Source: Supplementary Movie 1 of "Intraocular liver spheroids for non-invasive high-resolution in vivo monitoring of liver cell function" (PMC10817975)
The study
The authors make spheroids from primary mouse liver cells enriched in hepatocytes, transplant them onto the iris in the anterior chamber of the eye of recipient mice, and image them through the cornea by confocal microscopy in living, anaesthetised animals. They test how far the grafts connect to the host and keep liver functions.

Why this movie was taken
It is part of the study of the graft's blood supply. Before imaging, the mouse received, by tail vein, FITC-conjugated tomato lectin, which marks blood vessels (shown white), and red blood cells labelled with the far-red dye DiD (shown red). Single panel; the iris around the spheroid may also be in view. The printed clock runs from 18.176 to 24.161 s over 28 frames, about 0.22 s apart if evenly spaced. Scale bar 100 µm. The time since transplantation is not stated for this movie.

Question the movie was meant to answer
Where do labelled red blood cells appear relative to the lectin-marked vessels, and do they move, and if so how?

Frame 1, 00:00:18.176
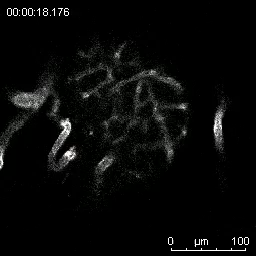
The graft is a spheroid of hepatocyte-enriched mouse liver cells settled on the iris, where it must draw on host blood to survive. In liver, hepatocyte plates lie against narrow, fenestrated sinusoids that bring oxygen and solutes and carry products away. In a graft, capillaries may grow in from the iris, perhaps joined by endothelial cells carried over with the donor preparation; this frame cannot tell those origins apart. Tomato lectin binds sugars on the endothelial surface, and because it was injected into the tail vein, it should reach only vessels open to the host circulation. The DiD-labelled red cells then test whether blood actually moves through them.

At this moment the graft already holds a branching lectin-marked network about 160 µm across. Its thin vessels, roughly capillary calibre, enclose dark, unlabelled areas, probably occupied by hepatocytes. Wider vessels, including a brightly lined hairpin loop, lie beside the graft and are probably iris or feeding vessels; gaps between them and the network may simply be segments outside this optical section. No labelled red cell is evident yet. Since unlabelled red cells are invisible here, that does not mean flow has stopped: the network looks accessible to plasma, but its perfusion by cells remains untested.

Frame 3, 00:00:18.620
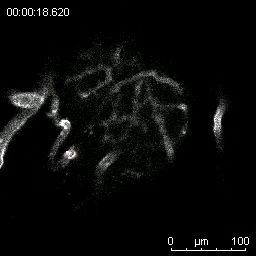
No labelled red cell has yet come into view moving, either in the host-side vessels or in the graft. A faint DiD signal now stands out within the lectin ring at the graft-facing end of the hairpin loop, but a weaker, more diffuse trace with much the same total signal is already there at 18.176 s. It is therefore more likely a fixed source than a cell that has just arrived. The ring, roughly 15 µm across, looks like endothelium cut nearly crosswise, which would place the signal in the lumen. The loop's upper bend and an equally lectin-bright vessel on the far flank of the graft show no DiD, which argues against lectin bleed-through; an adherent labelled cell, membrane debris or local background could each explain it. In other microvessels, red cells often travel tens of micrometres or more in one frame interval, so a signal that stays put is no evidence of flow.

The graft's network keeps its layout, still without evident labelled cells. The loop's lower bend dims while the wide vessel's walls sharpen, probably because breathing or pulse shifts the tissue slightly through focus.

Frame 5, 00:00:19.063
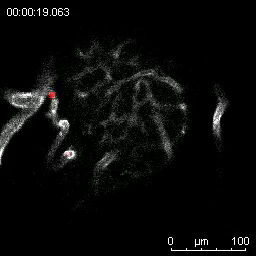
Red cells are now reaching the vessels beside the graft. At 18.841 s DiD signal lay inside the short, lectin-lined side branch of the wide vessel; it was absent one frame earlier and is gone now, as expected of a red cell swept through in under about 0.4 s. At the upper end of the narrow, winding vessel next to it, a compact, bright spot about 10 µm across has now appeared, probably one or two red cells entering this vessel where it turns into the section. A fainter trace at the same place 0.22 s earlier may be only a video-encoding echo of this spot, so it does not show a cell slowing there. Whether the wide vessel supplied it is unknown, since cells cannot be matched between frames.

The lectin ring keeps its faint DiD signal unchanged, which fits a lingering cell or weak background and not a passing one. The graft's own network still shows no labelled cell.

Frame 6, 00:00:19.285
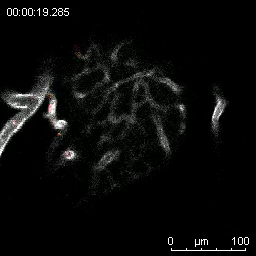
Red cells are probably moving along the narrow, winding vessel beside the graft. The bright DiD spot at its upper end has faded to a trace, while a paler DiD patch now lies about 17 µm along the lumen, toward the bend. If this is the same cell, it travelled at roughly 80 µm/s, slow for a capillary and consistent with a tortuous path; a second cell replacing the first would look the same, so direction is provisional.

DiD also appears, weakly, at the outer tip of a lectin-marked branch on the graft's upper margin: the first hint that host red cells reach its network, though one sighting does not establish flow. Other traces, just past the bend and inside the wide vessel, are too weak to count as cells and may be video-encoding echoes, so they add no evidence of passage there. The ring's signal stays where it was, favouring a lingering cell or background.

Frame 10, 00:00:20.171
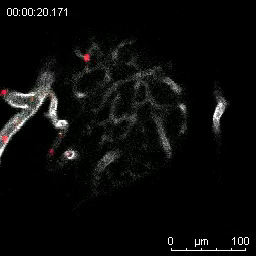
A host red cell is now travelling into the graft's own vasculature, so that network carries cells as well as plasma lectin. From 19.506 s, a bright DiD-labelled cell creeps inward along the upper-margin branch to a junction, about 19 µm in 0.66 s, speeding up from roughly 20 to 40 µm/s. A narrow entry could explain the slow start.

In the winding vessel beside the graft, one DiD position follows another down the lumen, around the bend and into its dim continuation, at about 50-110 µm/s. This supports the direction proposed earlier. In the wide vessel, cells probably move at 120-145 µm/s away from its blurred upper end. One seems to continue along the trunk while another passes into the side branch, reaching its outer end at up to about 190 µm/s. A diverging split would suit an arteriole, but these speeds are below even the roughly 0.5 mm/s reported for venules of the human conjunctiva (PMC6451216), and cell identities are uncertain, so the vessel type is open.

The faint specks past the bend and in the wide vessel coincide with the places occupied by bright cells at 19.950 s, so they are probably video-encoding echoes and not stationary cells. The ring's signal is also static, but it stands apart because no bright cell explains it.

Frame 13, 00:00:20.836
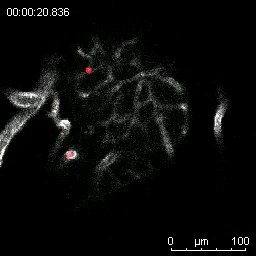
The host red cell carries on deeper into the graft. From the junction it follows a short connecting segment down to the rim of a capillary loop around a dark, probably hepatocyte-filled area, covering about 17 µm in 0.66 s (roughly 20-40 µm/s). Midway it looks elongated along its path, then compact again at the loop, as if squeezed through a narrow segment, though orientation could look the same.

Beside the graft, the lectin ring's lumen now brightens with DiD, well above its static level, just after a dim patch appeared at its edge about 11 µm away. A cell last seen in the winding vessel's continuation probably dipped out of the section and rose into the ring at about 50 µm/s, linking the two. The ring is thus the first stretch of this vessel to show both a fixed DiD source and a probable passing cell.

In the wide vessel, cells at the side branch's mouth and inside it give way to one farther along, then none. That supports intermittent flow into the branch, at about 125 µm/s if the mouth cell moved on.

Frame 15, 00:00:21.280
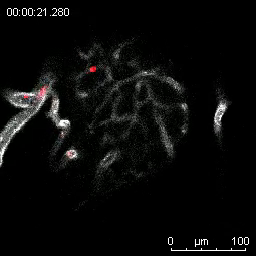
The host red cell pauses, then moves on inside the graft's capillary loop. It advances only about 1.5-2 µm in the first 0.22 s, then about 5 µm in the next (roughly 7-10, then 20-25 µm/s), taking the upper limb of the rim toward the graft interior. A red cell can linger at a fork until the pressure difference between the two limbs favours one. Its outline is slightly longer along the rim during the pause and nearly round as it moves off, so this stretch gives no clear sign of squeezing. A single cell nearly filling such a thin vessel would still pass close to neighbouring hepatocytes.

Beside the graft, DiD crosses the lectin ring to its graft-facing side and then drops back toward the faint static signal, strengthening the case that a cell passed through and left the section.

In the wide vessel, a cell appears near the blurred upper end, then an elongated DiD patch lies at the side branch's mouth. If it is the same cell, it moved at about 55 µm/s, slower than my earlier estimates, perhaps because it travelled near the wall. A second, small DiD signal brightens inside the side branch, supporting renewed entry there.

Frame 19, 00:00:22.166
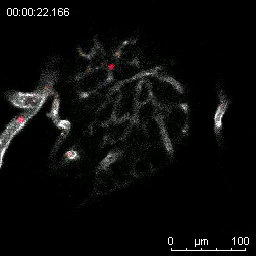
The host red cell crosses the upper limb of the graft's capillary loop, showing that this limb is open along its length. It covers about 25 µm in 0.89 s, never reversing: roughly 35 µm/s, slowing to about 16, then quickening to 25 and about 40. Uneven resistance in a narrow lumen, or changing pressure across the loop, could produce this. It now sits at the far end, where one lectin-marked segment descends and another branch lies above; which it will take is unknown. This slow passage probably gives neighbouring hepatocytes time for exchange.

In the wide vessel beside the graft, successive DiD positions fit one cell continuing down the trunk at 110-135 µm/s, about four times the graft cell's pace, while others cross the side branch outward at about 110-165 µm/s. This supports the proposed split, but pairing the cells differently would have some leaving the branch for the trunk, as in a venule. The winding vessel and ring show only their static signal, so no passage is evident there.

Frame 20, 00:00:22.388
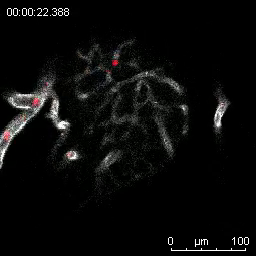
The host red cell resolves the choice left open at the end of the graft's capillary loop: it heads for the branch above rather than the descending segment. It moves about 7 µm in 0.22 s (roughly 30-35 µm/s), against the slight tissue shift, so the movement is real. It now sits at the branch's lower end, suggesting a connection that the lectin only partly outlines in this section. Because this branch curves back toward the graft's upper margin, the cell may be following a short peripheral circuit instead of going deeper. A weak DiD trace at the top of the descending segment could be a second cell or background.

In the wide vessel, one cell probably continues down the trunk, about 29 µm at 130 µm/s, matching its earlier pace. Another appears at the side branch's mouth; with no clear earlier position, it could be entering or leaving, so arteriole versus venule remains undecided. The ring's signal is unchanged.

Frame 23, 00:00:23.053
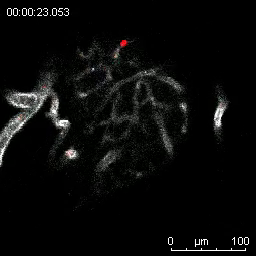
The host red cell travels up the curved peripheral branch of the graft, confirming that this branch carries flow and joins the capillary loop. It covers about 29 µm in 0.66 s in nearly equal steps, roughly 40-45 µm/s, a steadier pace than in the loop. The route may now be wider or free of forks. The cell has almost reached the branch's visible outer end, which fits a short peripheral circuit, though where it drains is unknown. The weak DiD trace at the descending segment fades without a clear cell following, so background is likelier.

A labelled cell also probably passes through the bright vessel on the far flank of the graft, its first sign of cell traffic. DiD lies near one end of that lumen at 22.610 s, about 18 µm farther along at 22.831 s, and is nearly gone now; one cell would have moved at about 80 µm/s.

In the wide vessel, the cell last seen at the side branch's mouth probably continues down the trunk at 110-120 µm/s, then leaves the field. It therefore was not entering the branch, but it could have left it or simply passed its mouth. Lectin now nearly closes that mouth, probably because a slight focus shift reveals a wall, so my proposed split is less secure.

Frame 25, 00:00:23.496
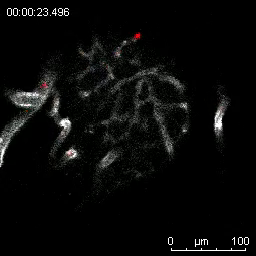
The host red cell moves past what I took to be the end of the graft's peripheral branch, so this vessel continues along the upper margin instead of stopping there. The cell covers about 21 µm in 0.44 s. Part of the second step is the tissue shifting the same way, and allowing for that the pace averages about 40-45 µm/s, much as before. Lectin now faintly outlines the lumen behind it, confirming that the cell is following a vessel. Because it keeps moving away from its entry point, it probably drains elsewhere, though the outlet is not visible.

In the wide vessel, a bright red cell appears at 23.275 s just inside the side branch's mouth and is gone 0.22 s later. Red cells therefore do occupy this branch, but a single position cannot show entry or exit. The lectin across the mouth has largely cleared, so the apparent closure was probably a focus effect, not a barrier. DiD now brightens near the trunk's upper end, probably another cell arriving; the weaker trace there just before may be its video-encoding echo. The ring remains static.

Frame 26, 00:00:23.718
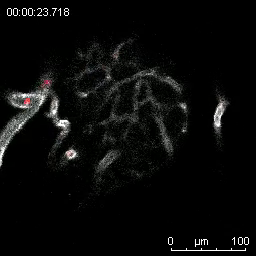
The host red cell that crossed the graft has now left the section, ending a continuous path of about 125 µm in 4 s, or roughly 30 µm/s on average. The lectin-marked vessel behind it is still faintly visible almost to its last position, but no DiD appears there or one step ahead. The cell probably followed the vessel up or down out of the section, possibly helped by a slight focus shift. Its outlet, and whether it rejoins an iris vessel, therefore remains unseen.

Beside the graft, a bright red cell now lies within the side branch. If it was the signal near the trunk's upper end 0.22 s ago, it travelled about 32 µm at roughly 140 µm/s, matching earlier trunk speeds and favouring entry into the branch, as in an arteriole. Arrival from the branch's outer end remains possible. DiD at the upper end has spread into an elongated patch, which may be another cell arriving; if instead the earlier cell has simply lingered there, the branch cell came from elsewhere. The ring shows no new passage.

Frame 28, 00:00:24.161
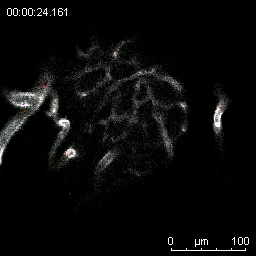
No labelled red cell crosses the graft or its neighbouring vessels in the last 0.44 s, although the lectin-marked network keeps its layout. Such a gap fits a small labelled fraction among many invisible, unlabelled red cells, so it does not show that flow stopped. The graft's entry branch holds no DiD, so no second cell is following the first. The only faint DiD left on the upper margin lies at the lower end of the peripheral branch, where the tracked cell sat at 22.610 s, and is probably a video-encoding echo of it.

The red cell in the side branch is gone by 23.940 s, and none appears down the trunk. At its earlier pace it could have covered the roughly 25 µm to the branch's visible end, so this mildly favours outward flow, as in an arteriole. The DiD patch at the trunk's upper end also fades with no cell following, so cells can slip out of the section and the arteriole reading stays unproven.

Overall, the movie shows one host red cell threading the graft's capillaries at about 30 µm/s, slower than most cells tracked in the wide vessel alongside. The graft's feeding and draining connections remain unseen.

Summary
The graft depends on blood flowing through vessels that thread between its liver cells. From 18.176 s, lectin given by tail vein outlines a branching network of capillary-calibre vessels in the spheroid, so these are open to host plasma. Their layout holds throughout. Labelled red cells pass through neighbouring, probably iris, vessels: intermittently in a wide vessel from 18.841 s, mostly at about 110-145 µm/s; down a winding vessel between about 19.1 and 20.2 s, at roughly 50-110 µm/s; and probably once through a vessel on the graft's far flank at 22.610-22.831 s, at about 80 µm/s.

Inside the graft, one host red cell enters by an upper-margin branch, moving clearly from 19.506 s. It reaches a capillary loop by 20.836 s, nearly pauses at its rim around 21.1 s, crosses the upper limb by 22.166 s, then takes a curved peripheral branch. It is last seen at 23.496 s and has left the section by 23.718 s. The dark areas between vessels are probably hepatocytes, which such slow transit would give time for exchange.

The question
The movie answers this partly. Labelled red cells lie within lectin-lined lumens or along lectin-marked paths, both beside and inside the graft, and they move. The clearest evidence is the graft cell in frames 19.506-23.496 s: about 125 µm in 4 s, averaging 30 µm/s, ranging from about 8 to 50 µm/s and never reversing. Frame 21.280 s shows it on the loop, and 23.053 s on the peripheral branch. Motion in the neighbouring vessels is faster but less certain, because cells must be matched between sparse positions, and faint traces that precede or outlast a bright cell at the same spot are probably video-encoding echoes, not stationary cells. One tracked cell cannot show perfusion of the whole network, and feeding and draining connections remain unseen. Movement through depth would make these speeds underestimates.

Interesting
1. The graft cell nearly stalls on entering the loop, then travels more steadily, at roughly 40-50 µm/s, in the peripheral branch. The change in speed is well supported; its cause is not. A narrow lumen or balanced pressures at the fork could explain it. Tracking many cells at higher frame rate, with three-dimensional lumen measurements, would separate these.

2. The tracked cell skirts the upper margin while no labelled cell is evident in the deeper network. Flow might favour a peripheral shunt, but sparse labelling could explain this equally well, so confidence is low. Longer volumetric recordings with more labelled cells and a plasma-dye bolus would map flow and outlets.

3. Faint DiD persists in the lectin ring from the first frame, 18.176 s, to the end, although a brighter cell probably passes near 20.8 s. An adherent cell, membrane debris or background could do this. Lectin bleed-through is less likely, because the equally lectin-bright vessel on the far flank shows no DiD for most of the movie. The persistence is clear, the source is not. Imaging before DiD-cell injection, spectral controls and an endothelial adhesion marker would help.

